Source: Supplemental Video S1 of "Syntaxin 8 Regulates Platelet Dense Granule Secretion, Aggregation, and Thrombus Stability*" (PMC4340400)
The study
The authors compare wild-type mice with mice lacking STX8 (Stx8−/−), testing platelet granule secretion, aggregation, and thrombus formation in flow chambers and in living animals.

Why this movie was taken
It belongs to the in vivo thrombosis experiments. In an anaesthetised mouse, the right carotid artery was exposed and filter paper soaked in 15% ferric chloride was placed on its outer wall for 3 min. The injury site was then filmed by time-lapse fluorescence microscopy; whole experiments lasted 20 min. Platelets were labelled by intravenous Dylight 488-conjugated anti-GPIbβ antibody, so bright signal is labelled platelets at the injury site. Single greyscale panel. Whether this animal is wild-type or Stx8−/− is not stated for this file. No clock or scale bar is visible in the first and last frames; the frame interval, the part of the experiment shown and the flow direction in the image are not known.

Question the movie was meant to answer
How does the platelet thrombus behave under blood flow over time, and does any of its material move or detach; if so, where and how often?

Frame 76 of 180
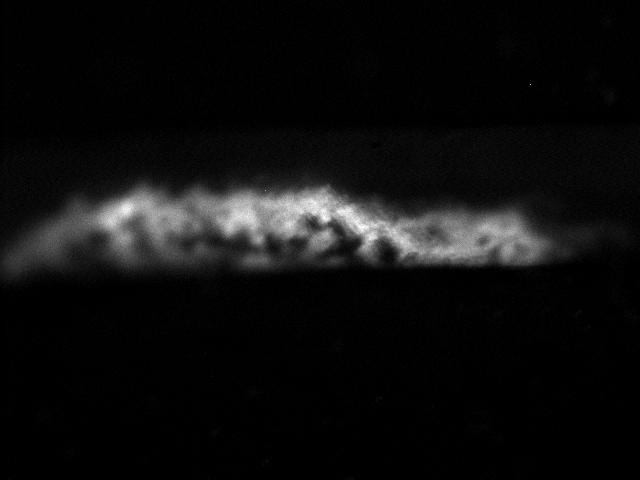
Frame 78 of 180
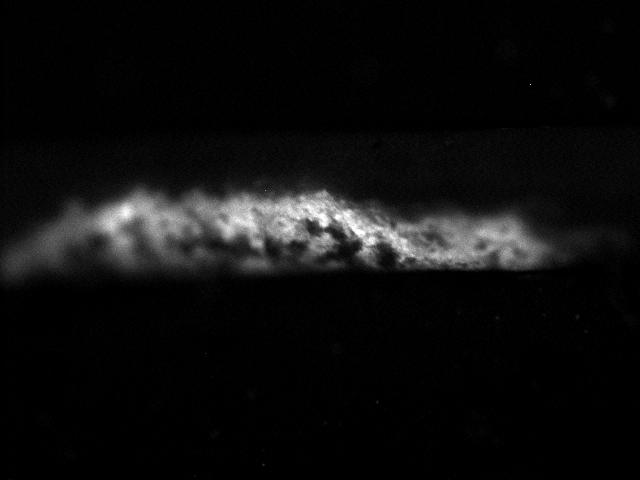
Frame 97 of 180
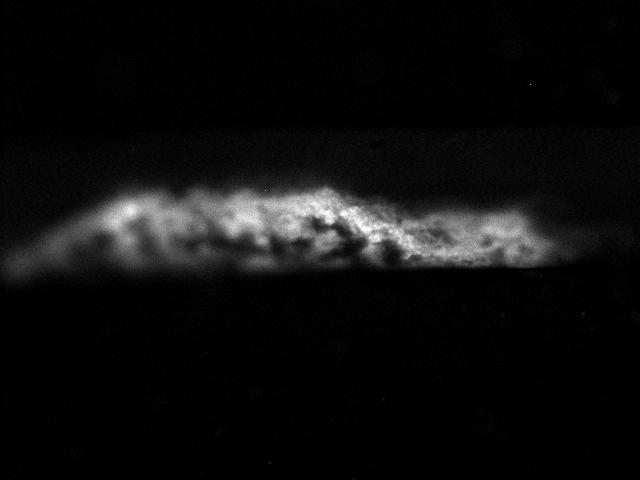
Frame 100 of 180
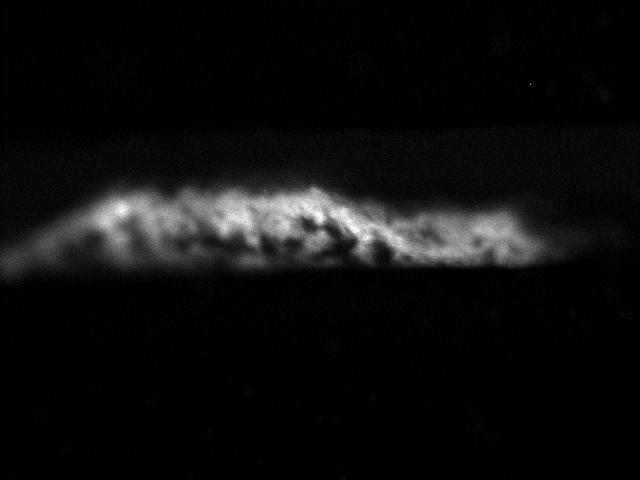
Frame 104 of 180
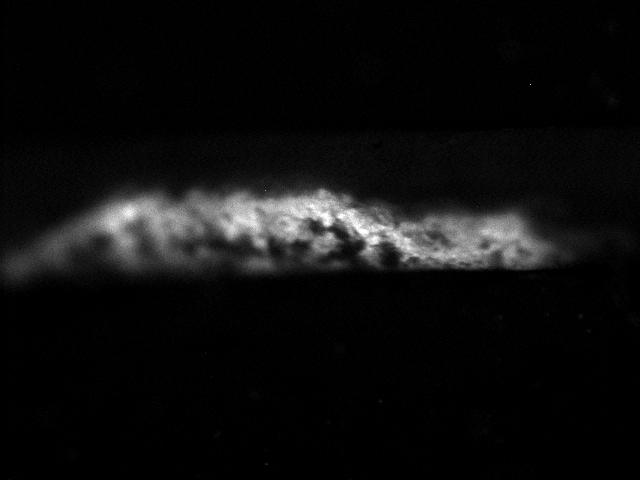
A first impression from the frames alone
A surface knob leans for many frames, then fails and is shed within a few. The platelet knob tilts toward the thick end from about 72, stands tallest at 86, collapses at 87, and leaves only a dim haze by 88–90. The flank behind it stays lower to the end, including when the ridge is sharply focused at 93. The slow tilt followed by rapid loss suggests progressive bond yielding, for example stretching or peeling of αIIbβ3–fibrinogen links or GPIb–VWF tethers, and not a sudden break of a rigid clot. Those bonds are unlabelled, so the mechanism is inference. A visible lean could warn of embolization before it happens, and that lead time might depend on granule secretion.

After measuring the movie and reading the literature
A platelet bump slides downstream and breaks off
On an artery clot in a mouse, one bump of platelets crept along the surface for about 14 frames and then slid and vanished within about five, the roll-then-detach sequence the source paper already illustrates.

A clot in a damaged artery has a firm core and a looser outer shell of platelets, and pieces of the shell are known to break away. The first reader saw one such piece go. The loss is real in the pixels, but the movie cannot follow the piece into the blood, and two details of the description are wrong.

On registered frames, a knob on the thin left flank grows from 13 px to 19 px between frames 72 and 86, then falls to 9.5 px at 87 and 2.2 at 90. Its signal falls by 21.6k over frames 86-90, the largest four-frame fall in the movie; elsewhere the largest is about 7k. A one-frame test would not have singled it out. A control box is steady. Sharp and blurred frames agree before and after, so focus is unlikely, though sharpness was measured on the central ridge.

The corrections: the knob does not tilt toward the thick end but moves left, away from it. And the flank does not stay low; it refills to 77.7k by frame 171, more than at frame 86.

Ordinary shell embolization explains this best. Flow from right to left is inferred from the movement and from the arrow in Fig. 7C. Settling onto the flank remains possible: a downstream box brightens at 87. But the gain fades, and a wider flank box also loses about 24k. Rotation out of focus needs a z-stack to exclude.

Slow yielding of specific bonds is untested, since none is labelled. A simulation does ascribe embolization mainly to stretched GPIb-VWF bonds. The idea that a lean warns of loss fares poorly. Of 4 moving pieces examined in 2 movies, 3 were lost, and only 1 of those crept for about 14 frames. The two in the second movie moved for about 3-4 frames first. The fourth, in this movie, stood up at 113-116, moved from x 235 to 197 and was still lodged at frame 180. These four were picked by eye, so no rate follows, and genotype cannot be compared.

The source paper already reports this behaviour. Fig. 7C shows a shell fragment dislodged, rolling at 5 s and gone at 6 s, and Fig. 7D counts more such events in Stx8−/− mice. P2Y12 block likewise raises shedding. What is left is small: variable creep and one re-lodging, worth timing in three dimensions.

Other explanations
1. Flattening onto the downstream flank with no real shedding: about 10%. For: material is lower and further left at 87 and the downstream box gains about 8k. Against: that gain fades in about 4 frames, and even the wide flank box loses about 24k over 86-91.
2. Rotation or movement out of the focal plane: about 4%. For: single plane, blurred flank, later refill to 77.7k by frame 171. Against: wide-field light should remain nearby; sharp and blurred frames agree before and after. A z-stack is needed and cannot be had.
3. Tissue motion: about 1%. Frames 87-90 carry a shift of about 4 px, but the loss remains after registration and at frames 94-95 where the shift is below 1 px.
4. Slow bond yielding giving a usable warning. The mechanism is untested because no bond is labelled. The warning part came out badly: of 4 moving pieces examined in 2 movies, 3 were lost and 1 was not. Only 1 of the 3 losses had a creep of about 14 frames; the others had about 3-4. The fourth stood up at frames 113-116, moved from x 235 to 197 by frame 122 and was still present at x about 191 at frame 180.

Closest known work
PMC4340400 (opened) is nearest: same model and same dislodge-roll-detach sequence, with counts. Left as new: only that lead varied in the few events here and that one piece re-lodged.
PMC2853564 (opened as passages): P2Y12 block or deficiency increases embolization; no bump-level mechanics.
PMC10275038 (opened as passages): simulation with viscoelastic bound platelets; embolization mainly from stretching and breaking GPIb-VWF bonds; detached pieces lodge and are later pushed on. Same mechanism proposed, not in vivo.
PMC7224566 (opened as passages): simulation in which weak thrombus regions deform downstream and detach; notes the lack of quantitative in vivo data.
PMC8745592 (search results only; not opened): Syk and aggregate stability.

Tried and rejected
Duplicate frames (none). First registration failed on array shape, redone. Automatic outline-drop list was dominated by flicker at the right end and tissue motion, so not used as a count. First crops of the second movie missed the outline, replaced. Outline threshold 55 unstable. Single-frame drop test did not separate the event from other fluctuations (7.5k vs 7.6k); the 4-frame test did. My first statement that one second-movie loss took a single frame was wrong: its source box was already falling from 362.7k at frame 112 to 316.5k at 116. Seven searches of titles and abstracts found no in vivo lead-time study; weak evidence of absence.

